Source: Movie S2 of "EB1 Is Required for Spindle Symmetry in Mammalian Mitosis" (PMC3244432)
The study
The authors microinject monoclonal antibodies against EB1 (a protein that binds growing microtubule ends) or its partner APC into living NRK-52E cells (normal rat kidney epithelium, which stay flat in mitosis), film them, and test what these proteins do in cell division.

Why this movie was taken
It is the example for the EB1-specific antibody 1A11, one of five antibodies compared; a non-specific mouse IgG (4 U) is the control, shown in another movie. Cells were chosen in prophase, before nuclear envelope breakdown, injected by hand with antibody plus red fluorescent dextran, and filmed straight afterwards. Single panel, phase contrast, grey levels only: no fluorescent marker is shown, and chromosomes are seen by phase contrast. One frame every 30 s, for up to 2 h; the file has 134 frames (about 67 min if no frames were dropped). No clock, scale bar or labels in the frames; neighbouring cells are also in view.

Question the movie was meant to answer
Does injecting the EB1 antibody in prophase change how the cell goes through mitosis and, if so, what changes and when?

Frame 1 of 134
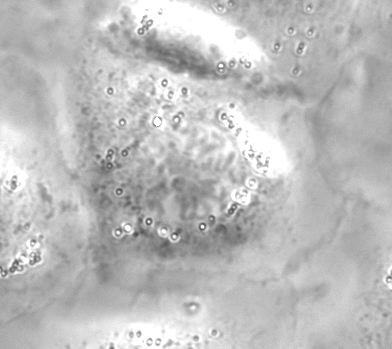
The central cell is a flat kidney epithelial cell entering mitosis. Its chromatin has condensed into short, dense threads, seen best on one side of the nucleus, while refractile granules (probably lipid droplets or lysosomes) still keep outside and outline much of the nuclear territory. That fits the late prophase chosen for injection. I cannot trace a continuous nuclear envelope, so breakdown may be close or just beginning. No metaphase plate is present, and microtubules, centrosomes and antibody are invisible in phase contrast.

Normally, the duplicated centrosomes separate, and once the envelope opens, their microtubules reach in and capture kinetochores. Chromosomes then congress to the equator, and the spindle checkpoint delays anaphase until kinetochores are properly attached. EB1 rides on growing plus ends and recruits partners such as APC, helping to tune microtubule dynamics, kinetochore attachment and the astral contacts with the cortex that position the spindle.

Antibody 1A11 should perturb EB1 just before this assembly begins. The readouts are therefore how fast chromosomes align, whether they stay aligned, when anaphase starts, and whether segregation and cytokinesis are clean. This cell's timing will mean something only against the IgG-injected control, since injection itself can slow a cell. At this starting point, nothing yet reveals an antibody effect.

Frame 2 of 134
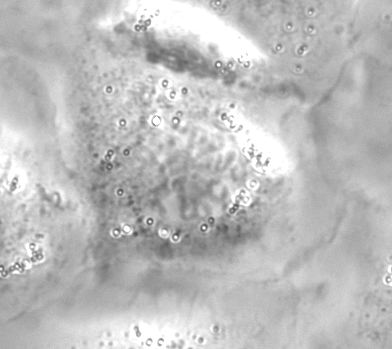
The cell is still in late prophase or at the very start of prometaphase, and 30 s has brought no clear change of stage. The condensed chromosomes remain spread through the nuclear territory, with no gathering toward an equator. The short rods on the side near the bright, thick cell margin look somewhat more distinct. Continued condensation could do this, but a small focus shift is at least as likely, because the dark cytoplasmic band at the cell's far edge sharpens too.

The refractile granules around the chromosomes barely move and mostly stay outside, so neither spindle forces nor mixing of cytoplasm into the nuclear space has visibly rearranged them. That does not prove the envelope is intact, since its breakdown can precede obvious chromosome movement. The cell stays flat and shows no gross injection damage. An EB1 effect cannot be judged until chromosomes begin to congress.

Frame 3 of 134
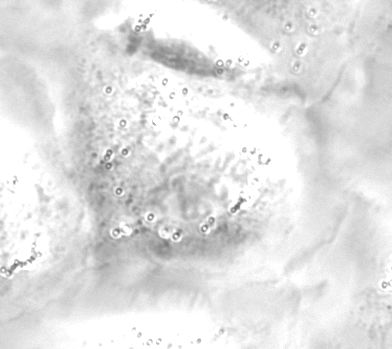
The cell remains at the late prophase to early prometaphase boundary. Its condensed chromosomes are still spread through the nuclear territory, with no equatorial plate. Neighbouring cells brightened along with it, so the washed-out cytoplasm reflects exposure or illumination rather than swelling or a change in cell thickness.

Through that glare, several chromosome rods in the half of the nucleus nearest the thick margins now look longer and lie roughly side by side, pointing outward from the middle. If this persists, it could mean that the envelope has opened and early spindle microtubules are beginning to orient chromosomes. A slight focus change bringing other chromosomes into view would look the same, so I would not call it breakdown yet.

The granules beside the chromosomes shift only slightly, with no directed streaming toward spindle poles. The cell is still spread and intact about a minute into the film, and nothing yet separates an EB1 effect from normal entry into mitosis.

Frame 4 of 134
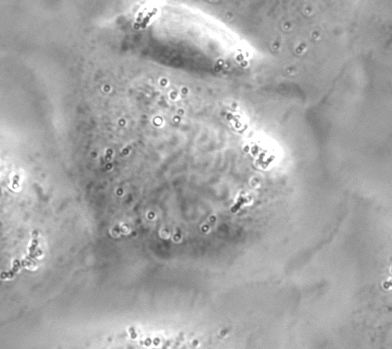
The cell is still at the transition from prophase to prometaphase, with condensed chromosomes spread through the nuclear territory and no equatorial gathering. Now that the glare has gone, the slender rods on the side facing the granule cluster are still there, side by side and pointing roughly outward, so this arrangement was not produced by the overexposure of the previous frame. It modestly strengthens the idea that chromosome arms are becoming ordered. Early microtubule contacts after envelope opening could do this, but so could condensed chromosomes still tethered to an intact envelope, and phase contrast cannot separate the two.

The granules still ring the chromosomes and have moved little. Those that seem to reappear at the cell's edge were mostly hidden by the glare, so they are not evidence of transport. About 90 s into filming, no congression is visible, which is too early to count as an EB1-dependent delay.

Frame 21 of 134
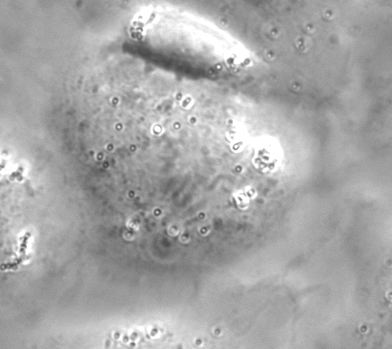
The cell has now entered prometaphase, and its chromosomes are gathering. The nuclear half facing the thick, bright margin, which held the side-by-side rods at 90 s, has largely emptied. Condensed chromosomes instead cluster toward the opposite half as short, dark, roughly parallel rods, with at least one long, curved chromosome lying off to the side nearest the granule clumps. The shift was gradual, becoming clear about 4.5 to 6 min into filming, so the envelope probably opened shortly before then, though its rupture is not visible. Spindle microtubules capturing kinetochores and motors pulling on them would produce this inward movement.

The array at 90 s therefore probably reflected chromosomes still held at the nuclear periphery rather than oriented by a spindle. Granules still mostly surround the chromosome region.

At about 10 min, there is no tight metaphase plate. Microtubule capture evidently proceeds despite the antibody, but incomplete alignment at this age is also ordinary in unperturbed prometaphase, so no EB1 effect can be claimed yet.

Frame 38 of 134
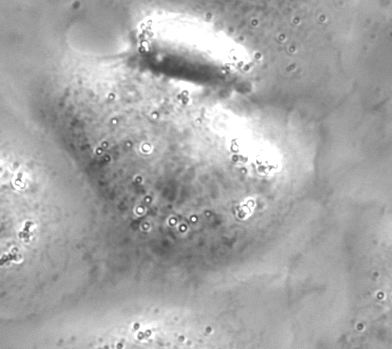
The cell is still in prometaphase, with its chromosomes gathered but not aligned. Over these 8.5 min the condensed rods stay in one loose, broad group, now spread sideways with blurred arms still pointing in several directions, and no tight plate forms. The long, curved chromosome near the granule clumps stays recognisable until about 14 min, then can no longer be told apart. It may have been drawn into the group by kinetochore microtubules and motors, but it could also have tilted out of focus.

The cell periphery changes too. From about 14 min a smooth, rounded clear bay opens beside the thick bright structure and slowly enlarges, with a thin strand crossing it. The cell edge is probably withdrawing there and leaving a retraction fibre, while the bright margin near the granule clumps broadens. This suggests cortical contraction and modest mitotic thickening, though injection stress could contribute. Small dark blebs already swell and shrink along the thick structure, and at 11 to 14 min some are distinctly round, so cortical pressure is being released there.

At about 18.5 min, roughly 12 to 14 min after gathering became clear, there is no anaphase. The companion IgG-injected cell was also far from anaphase at this age, so this is not a delay. The looseness of the group would fit impaired EB1-dependent plus-end dynamics, but prometaphase chromosomes are normally unaligned too.

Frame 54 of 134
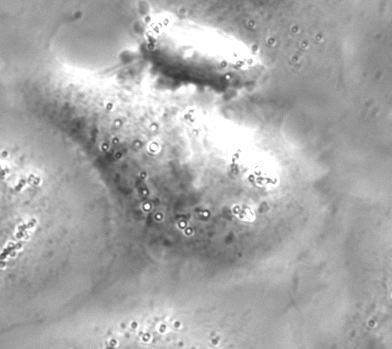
The cell stays in prometaphase, or at best is nearing metaphase, about 26.5 min into filming. Its chromosomes lose their loose, separate-rod appearance and become a darker, more compact but irregular mass, lengthening toward the thick bright region by 25 to 26.5 min. Kinetochore microtubules and motors may be drawing them toward an equator. Thickening or tilt of the spindle could also blur and superimpose them, so I would not call this a plate. No separating chromatid groups or furrow appear, which is consistent with a still-active spindle checkpoint.

The cell body is narrowing: its long free flank curves inward with a brighter halo, suggesting cortical tension and mitotic thickening. The clear bay beside the thick structure widens as this edge withdraws.

The blebs along the thick structure grow more numerous, and still form, shift and shrink within minutes, suggesting cortical pressure release. That structure may be a separate rounded neighbour rather than the cell's own margin, so its blebbing cannot be credited to the EB1 antibody. About 21 min have passed since the chromosomes gathered; the IgG-injected control cell spent longer than this before anaphase, so there is no sign of a delay.

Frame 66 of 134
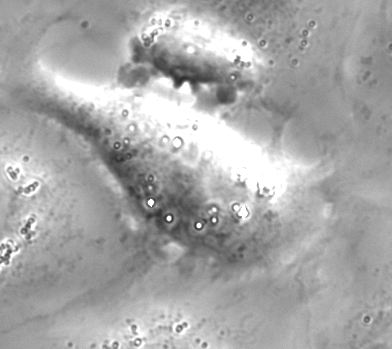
The cell is contracting and thickening while still apparently in mitosis, with no visible anaphase at about 32.5 min. Between roughly 28 and 32.5 min, its long free flank pulls further inward, the opposite edge becomes a smooth, strongly haloed border, and one end draws out into a narrow taper. Actomyosin tension and loosening adhesions probably drive this. The inward curve lies along the taper, with no paired indentation between separating chromatids, so I would not call it a cleavage furrow. By about 32 min a small clear spot also opens at the cell's attached edge, so detachment begins there before any sign of anaphase.

The chromosomes remain a blurred dark mass among the granules. Increasing thickness now hides their alignment, so neither a plate nor stray chromosomes can be scored. Lasting checkpoint activity would fit. The IgG-injected control cell also draws in and develops a strong halo before anaphase, so contraction of this kind need not be an antibody effect.

As the border retracts, a clearer gap opens beside the blebbing body, strengthening the view that it is a separate neighbour. Its blebs grow larger and turn over within a minute or two, indicating repeated cortical detachment and retraction there, rather than in the injected cell.

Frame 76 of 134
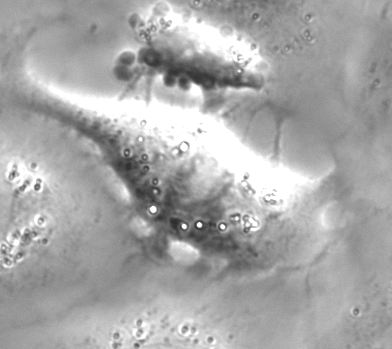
The cell may be starting anaphase at about 37.5 min. Until roughly 35 min the chromosomes remain one blurred dark mass; by 36 to 36.5 min this mass becomes mottled and spreads. Now a pale zone lies between two darker, streaky bands, probably separating sister-chromatid groups with the spindle midzone between them. Checkpoint release, separase cleaving cohesin and shortening kinetochore fibres would produce such a split within a minute or two. Focus shifted slightly at the same time, however, so the gap could be a newly visible level of an unaligned mass. Continued widening would settle it.

If this is anaphase, it begins about 31 to 33 min after chromosome gathering became clear, without a convincing plate beforehand. The IgG-injected control cell took roughly 40 min over the same stage, so the antibody neither blocks nor visibly delays anaphase here. No cleavage furrow is visible.

The clear spot at the attached edge grows several-fold, so the cell keeps detaching there independently of any furrow. The haloed border stays concave, and thin strands, probably retraction fibres, now bridge the gap to the neighbour, which is still blebbing.

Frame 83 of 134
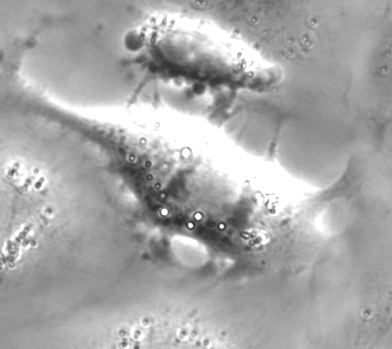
The injected cell is in anaphase. The two dark bands suspected at 37.5 min have moved steadily apart, reaching roughly 1.7 times their earlier spacing by 41 min, so a focus shift no longer explains the pale gap. Separase has evidently cut cohesin, and shortening kinetochore fibres plus spindle elongation are probably carrying the sisters poleward; without visible poles I cannot divide their contributions. Nearly all the movement is by the set beside the granule clumps, while the other set stays almost in place.

The chromatid sets first look streaky and ragged, probably from trailing arms, then draw into compact, roughly parallel bars by about 39 to 40 min. They separate along the cell's long axis. No lagging chromosome or bridge is evident in the clear midzone, though the bright halo hides part of it.

The antibody therefore did not prevent checkpoint release or broadly effective segregation here. In the IgG-injected control cell both sets moved visibly, although unequally, so the one-sided movement is worth noting; reshaping of the whole cell could also produce it. No cleavage furrow is recognisable yet.

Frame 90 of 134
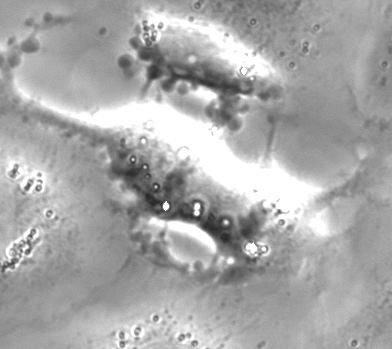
The injected cell is in late anaphase, and its equator is narrowing. The chromatid sets part by about another quarter between 41 and 44.5 min, mostly through movement of the set beside the granule clumps; the pace falls but does not stop. The other set hardly moves. Spindle elongation probably contributes, since the neighbouring granules shift outward with the moving set. No bridge is evident in the visible midzone.

Across the midzone the cell loses about a quarter of its width. Most of this comes from the attached edge, which pulls inward and enlarges the clear gap beside it; the haloed flank moves less. The location fits an actomyosin ring activated by midzone RhoA signalling. The gap had opened some minutes before anaphase, though, so continuing detachment probably contributes. The IgG-injected control cell also opens a gap beside its midzone before anaphase and furrows mainly from that side, so lopsided ingression is not evidence of an antibody effect.

From about 42.5 min blebs swell in a beaded line that continues the tip of the taper, and others appear around the gap. Polar cortex often blebs as equatorial contraction raises pressure, and beads on retraction fibres of the injected cell would look like this, but their cell of origin is uncertain. I see no such blebs around the control cell.

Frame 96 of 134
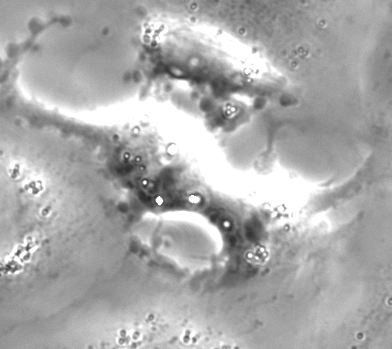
The injected cell is finishing anaphase, and its equator is constricting. Between 44.5 and 47.5 min the chromatid sets part by roughly another 10%. The set beside the granule clumps has nearly stopped and draws into a rounder, compact patch, while the other set now moves away from it. Granules on either side of the midzone also spread apart, which suggests that the whole cell is elongating, through spindle elongation and cortical reshaping rather than kinetochore-fibre shortening alone.

The midzone loses more than a third of its width in these 3 min. The attached edge keeps moving inward, enlarging the clear gap, and the haloed opposite flank closes in as well. Narrowing from both sides strengthens the case for an actomyosin furrow, but the halo hides the true edge and detachment could still contribute. No bridge is evident, and abscission is far off.

Blebs persist in the beaded line beyond the taper and increase along the gap's far rim; a small one appears from about 46 min beside the injected cell's flank. Some are probably on this cell's own withdrawing margin, but ownership is not proven, and the neighbour blebs too. Late division thus proceeds despite the antibody.

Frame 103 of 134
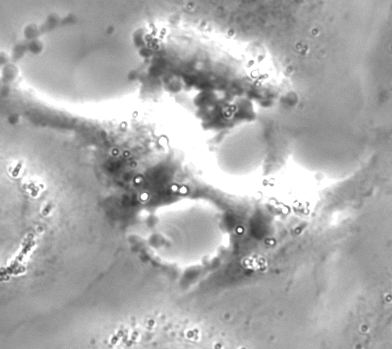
The injected cell is now in cytokinesis: its equator has tightened from a broad waist into a slender cytoplasmic neck between the two chromatid sets. By 51 min the neck is roughly half its width at 47.5 min, as the clear gap on the attached side deepens and rounds. Narrowing confined to the midzone makes simple detachment a poor sole explanation, and supports an actomyosin ring positioned by midzone signalling to RhoA.

Refractile granules flanking the equator move apart more than the chromatid sets, probably carried by cytoplasm displaced into the two daughters. The sets separate only slightly further and remain compact and dark, with no reformed nuclei recognisable. No chromatin bridge is evident, although the dark neck could hide a thin one.

Blebs multiply along the gap's far rim, suggesting local cortical pressure release, but their owner is unclear. The antibody has therefore not blocked furrow ingression here; complete separation remains untested.

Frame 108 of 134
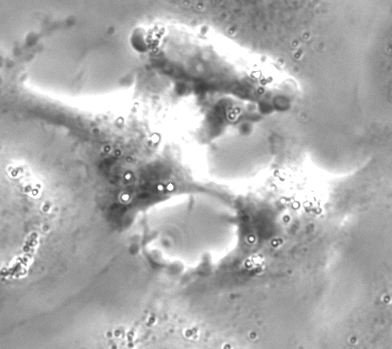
The injected cell is late in cytokinesis, its neck now drawn into a thin, arched intercellular bridge. By 53.5 min the bridge is roughly half as thick as at 51 min, and it lengthens as the daughters pull apart. Actomyosin constriction probably still contributes, along with traction from the daughters. Phase contrast cannot show the compacted midzone microtubules or a midbody expected inside, and the bridge remains continuous, so abscission has not occurred.

Refractile granules flanking the bridge move further into each daughter, while the chromatin masses shift less. Both masses look somewhat broader and softer-edged, which could be early decondensation but also defocus; no nuclear outline is recognisable.

Short, thin strands become distinct from about 52 min, projecting into the widening gap from the bridge and one daughter. They are probably retraction fibres left by the withdrawing edge. Blebs on the gap's rim and the neighbour keep turning over. The antibody thus permits furrowing down to a narrow bridge here.

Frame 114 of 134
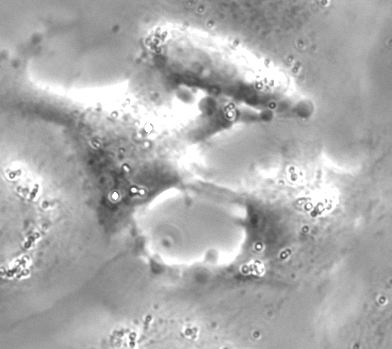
The two daughters are moving apart and probably beginning to flatten, while a cytoplasmic bridge still joins them at about 56.5 min. Refractile granules on both sides of the bridge shift further outward, and the halo along the right-hand daughter's free edge and above the bridge weakens, which fits thinning margins. After mitosis, falling Cdk1 activity normally lets adhesions rebuild and cells respread, and this traction could pull the daughters apart.

The bridge does not keep narrowing. From about 54.5 min it turns into a paler, straighter ribbon with faint lengthwise lines, so the thinning reported at 53.5 min was not steady. A thin sheet spreading beside it, or a flattened bridge stretched under tension, would look like this. It remains continuous, so there is no abscission. One short strand hanging from it shrinks to a stub, as a retracting fibre would.

The chromatin masses are diffuse, without recognisable nuclei. Blebbing continues on the neighbour and gap rim. Nothing here adds evidence for a late antibody effect.

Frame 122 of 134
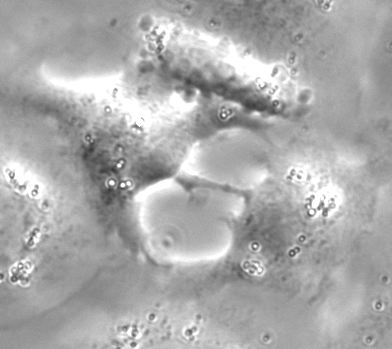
The daughters are respreading while a clearer, finer intercellular bridge still joins them at about 60.5 min. The pale ribbon seen at 56.5 min condenses between about 58.5 and 60.5 min into a thin dark strand. Some of that ribbon was therefore probably a thin sheet alongside the bridge, now withdrawn. The smooth area on the bridge's far side also gains a sharp, haloed border, so open gaps now seem to flank the bridge on both sides.

A small dark swelling on the strand from about 60 min could be a midbody, but it is off-centre and may be only a retained cytoplasmic lump. The strand is unbroken, so abscission has not occurred.

Below the bridge, the right-hand daughter's edge advances into the gap and its dark central mass softens, fitting postmitotic flattening. A large bleb on the gap's opposite rim gives way to a thin margin, and rim blebbing subsides, suggesting a calmer cortex there; the neighbour keeps blebbing. No nuclei are recognisable, and no late antibody effect is apparent.

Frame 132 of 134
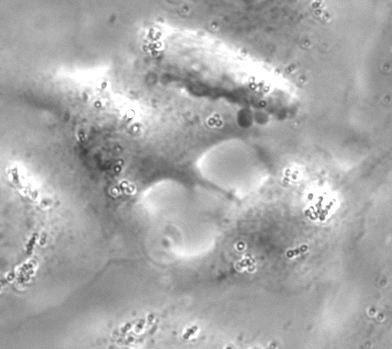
The daughters continue respreading, closing the gaps around a bridge that still joins them at about 65.5 min. Their margins advance into the large gap below the bridge and, more slowly, into the one above; the surrounding halos soften as the cell edges thin. Actin-driven protrusion and renewed adhesion probably power this.

The exposed bridge shortens, mainly because the left-hand daughter's cytoplasm broadens around its base from about 62 min. The dark thickening nearest that daughter merges into this base, so it was probably a cytoplasmic lump rather than a midbody. A slight thickening nearer the other end is a better candidate, but unproven. No break is visible, so abscission remains untested.

The chromatin regions keep fading without recognisable nuclear outlines, as flattening or decondensation would produce. The neighbour still blebs vigorously while the daughters flatten and the blebs around the gap and taper are gone, so those blebs accompanied division and may have belonged to the dividing cell. This cell therefore completes anaphase and furrowing despite the antibody, and in no longer time than the IgG-injected control cell needed to reach anaphase after its chromosomes gathered.

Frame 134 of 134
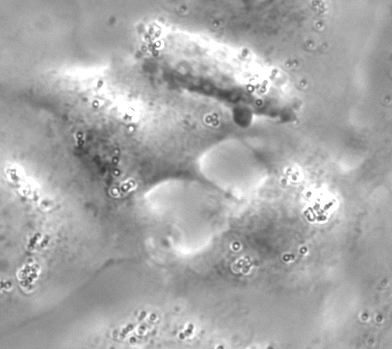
The daughters are still joined by a thin bridge as filming ends at about 66.5 min, and they have changed little in this last minute. The margin of the large gap below the bridge creeps inward slightly, consistent with continued respreading. The bridge and its candidate midbody look fainter, but granules across the field change contrast too, so a focus shift explains this better than abscission. In HeLa cells abscission took about 65 min in control conditions (PMC9730121), so survival of this bridge, thin for only about 13 min, is not evidence of failure. No reformed nuclei can be recognised.

The neighbour's blebs turn over within 30 s: several along its lower edge give way to one large one, so its cortex is still repeatedly detaching and retracting. The cause is unknown.

Overall, 1A11 blocked neither anaphase nor furrowing here. The interval of roughly 31 to 33 min from chromosome gathering to anaphase lies within that of the companion controls, about 30 min in a GST-injected cell and 40 min with IgG, so it gives no evidence of a delay. The candidate effects are instead the loose chromosome group without a convincing plate, the one-sided early chromatid movement, and blebbing around the dividing cell.

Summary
A mitotic cell builds a microtubule spindle that captures and aligns its chromosomes. The spindle checkpoint holds back anaphase until kinetochores attach, and then separase frees the sister chromatids and an actomyosin ring divides the cytoplasm. EB1, on growing microtubule ends, helps tune capture and cortical contact.

Here the antibody-injected kidney cell started in late prophase. Its chromosomes gathered from about 4.5 to 6 min, so the nuclear envelope probably opened shortly before. They stayed a loose group, then an irregular mass, with no convincing plate. Meanwhile the cell contracted and thickened, strongly by 32.5 min, which hid alignment, and a gap opened at its attached edge. Sisters probably began separating at 36.5 to 37.5 min and were clearly apart by 41 min. The equator narrowed from about 41 to 42 min, became a slender neck by 51 min and a thin bridge by 53.5 min. The daughters then respread, probably through renewed adhesion, and were still bridged at 66.5 min, with no recognisable nuclei.

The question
The movie answers this partly. 1A11 did not block chromosome gathering, anaphase or furrowing in this cell (frames 21, 83 and 108), and no lagging chromosome or bridge was evident, although the halo hid part of the midzone. Nor is there a visible delay: gathering (frames 10 to 13) to probable anaphase onset (frames 74 to 76) took about 31 to 33 min, against roughly 40 min in the IgG-injected control and about 30 min in a GST-injected one. The candidate changes are in quality, not timing. Before anaphase the chromosomes stayed loose, where the authors describe tight congression in their control; thickening limits how well I can score this in either cell. From late anaphase blebs appeared around the dividing cell, which I do not see in the controls. Single cells cannot establish either effect. Spindle position and abscission remain unresolved.

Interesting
First, blebs formed in a beaded line beyond the taper and around the gap, mainly from about 42 min, and subsided as the daughters respread. Similar beaded strands radiate from a cell injected with an EB1 fragment in a companion movie. Weakened astral microtubule control of cortical contractility could cause this, but ownership is uncertain because a thick neighbour bleb­bed from the first minutes to the end. A membrane marker confined to the injected cell, with myosin imaging and a ROCK inhibitor, would test it.

Second, chromatid movement was one-sided. The set beside the granule clumps travelled about seven times as far as the other until 44.5 min; then the other set moved while the first nearly stopped. In the IgG control the inequality was only about two- to threefold. An off-centre spindle with uneven cortical pulling would fit, but so would reshaping of the cell. Labelled spindle poles would separate these.

Third, retraction and lopsided narrowing are probably not antibody effects. The gap opened some 4 to 6 min before anaphase, so it began as detachment and the furrow then deepened it. The IgG control also retracted, opened a gap beside its midzone before anaphase, and furrowed mainly from that side. Local adhesion may therefore bias the furrow; cells on adhesive micropatterns would test that.

